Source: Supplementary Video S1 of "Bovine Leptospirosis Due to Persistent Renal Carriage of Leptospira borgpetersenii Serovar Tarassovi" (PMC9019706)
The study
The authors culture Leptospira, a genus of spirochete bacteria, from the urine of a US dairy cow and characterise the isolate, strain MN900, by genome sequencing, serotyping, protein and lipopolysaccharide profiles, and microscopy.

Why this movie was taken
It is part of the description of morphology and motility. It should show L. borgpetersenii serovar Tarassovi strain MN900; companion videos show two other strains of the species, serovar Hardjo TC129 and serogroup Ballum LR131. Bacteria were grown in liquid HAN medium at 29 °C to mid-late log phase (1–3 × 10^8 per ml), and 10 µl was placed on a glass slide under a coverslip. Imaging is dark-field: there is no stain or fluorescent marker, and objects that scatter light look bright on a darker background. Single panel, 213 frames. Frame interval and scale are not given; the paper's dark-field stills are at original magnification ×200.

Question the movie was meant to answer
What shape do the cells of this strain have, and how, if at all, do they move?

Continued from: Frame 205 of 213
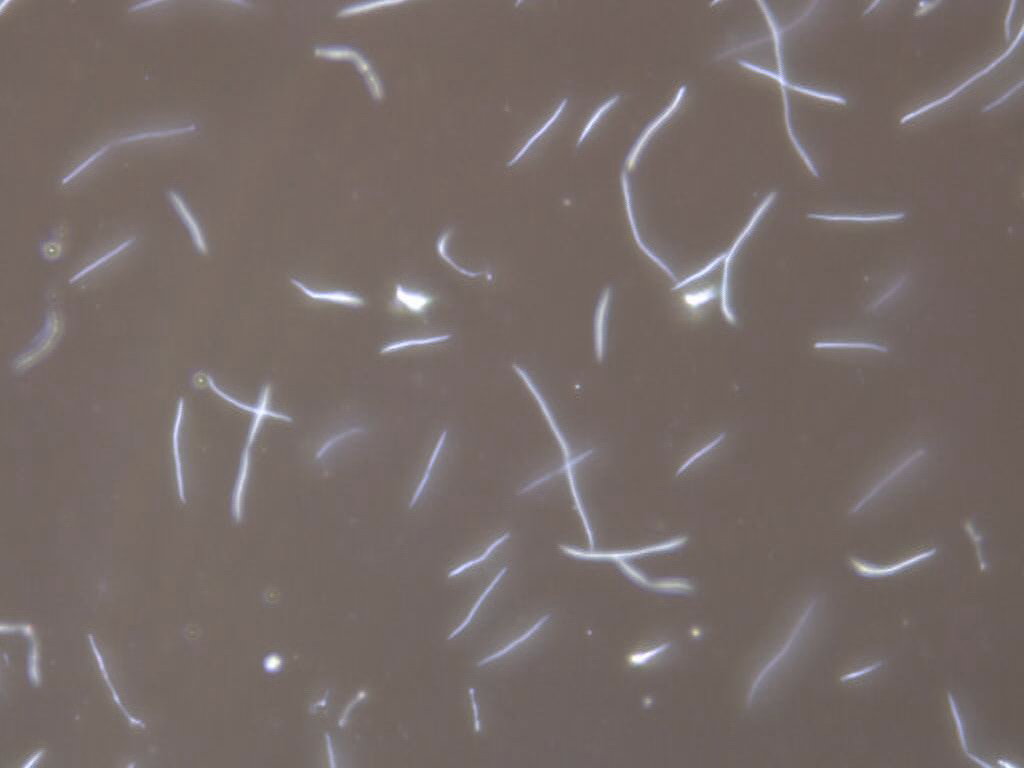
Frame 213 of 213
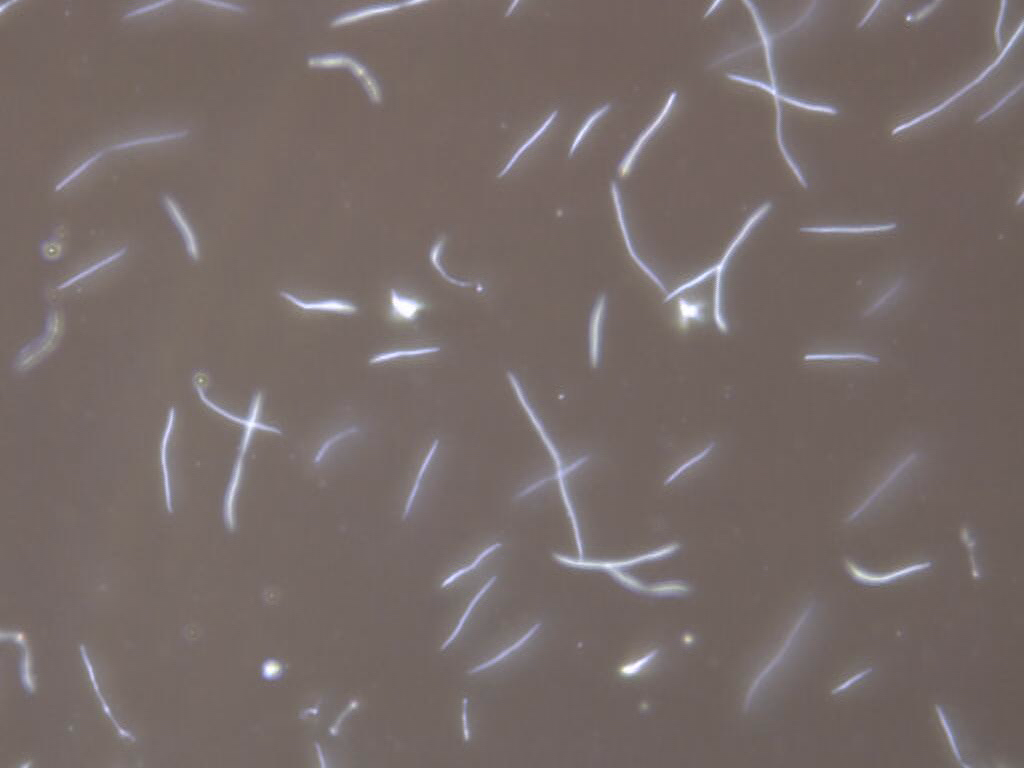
The elbowed pair of leptospires parts at its corner: the gap widens, with a distinct tip on each side, as the lower arm drifts slightly faster and the upper arm lags and straightens. These two cells were seen to meet and overlap earlier, so chance overlap or brief, weak adhesion explains the parting better than division; no constriction is resolved.

The other long cell's tip slides slightly along the crosswise leptospire, favouring overlap. The hanging cell's far end still lags, but the crosswise cell keeps its shallow V, so attachment there stays unresolved. The short cell below the fork ends as a compact bright spot, probably seen nearly end-on.

To the movie's end, these slender, straight, bowed or kinked cells are carried by flow, with no clear swimming or repeated end gyration. In the companion films of the Hardjo and Ballum strains, by contrast, many cells' hooked ends whirl visibly, changing outline within a few frames. Dark-field imaging can therefore show gyration when it happens, and its absence here is meaningful if the frame rates are similar. This sample still does not prove that the strain is nonmotile.

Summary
Leptospires normally swim when periplasmic flagella, hidden beneath the outer membrane, gyrate the two cell ends asymmetrically. This machinery is known from other work and is not resolved here. No time scale was given, so timing is by frame.

From frame 1 to frame 213 the liquid carried slender cells together, roughly one typical cell length every 50 frames, whatever direction they pointed, and none clearly advanced along its own axis. Several blurred cells lagged, as expected if flow slows near the glass. One curved cell stayed in place throughout, probably on the glass. Unequal speeds pivoted some cells and rearranged contacts: a three-cell cluster came apart by about frames 65–90, a curved cell and a bowed cell met near frame 161 and became a crossing by frame 213, and a T between a crosswise and a hanging cell, formed near frames 144–150, lasted to the end.

Outlines also changed slowly. The angular cell opened, looked almost straight near frame 104, then folded to nearly a right angle on the opposite side by frame 161, as a rigid kink carried about half a turn would. Two cells became short and very bright, probably tipping toward end-on. Two apparent long cells parted into separate bodies, one near frame 65 and one by frame 213.

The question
The movie answers the question partly. For shape, frames 1, 116 and 213 show thin cells of varied length, mostly straight, gently bowed or kinked; clearly hooked ends are uncommon, though one slender cell keeps a small hook nearly throughout. Fine coils are not resolved, and some apparent branches or very long cells are overlaps.

For movement, frames 1 to 213 show shared drift with individual tilting, pivoting and slow turning, but no clear swimming, repeated end gyration or hook-to-spiral switching. The companion films serve as a positive control: there, hooked ends visibly whirl, and most tracked cells flicker in apparent length from frame to frame (about nine in ten, against about one in six here, with the same difference among cells of similar length). Frame rates are not given and may differ. The sample shows no convincing active motility; it does not prove the strain nonmotile.

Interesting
First, the cells resemble known flagellar mutants. A spontaneous fliM mutant of L. interrogans was straight, mostly without hooks, not swimming, and about 16.5 µm long against 9.4 µm for the motile strain, with cells often in chains [PMC4820103]. Here too cells are mostly hookless and, if magnification is the same, about twice as long as in the companion films (moderate confidence in the resemblance, low in the cause). Flagellar gene sequence, cryo-electron tomography and soft-agar spreading could test this; viability staining would show whether the drifting cells were alive.

Second, apparent joints are not all alike. The elbowed pair was seen to overlap by frame 70 and part by frame 213, which argues against division (moderate confidence). Yet the fork's short arm stays at another cell's tip throughout, so some cells may adhere or remain chained (low confidence). Controlled flow, gentle dispersal and membrane staining could distinguish these.

Third, a few short, thin forms carry bright knobs at an end (frames 59 and 116). These could be membrane blebs, damaged cells or attached debris (low confidence). Cryo-electron tomography, compared across culture ages, would help.

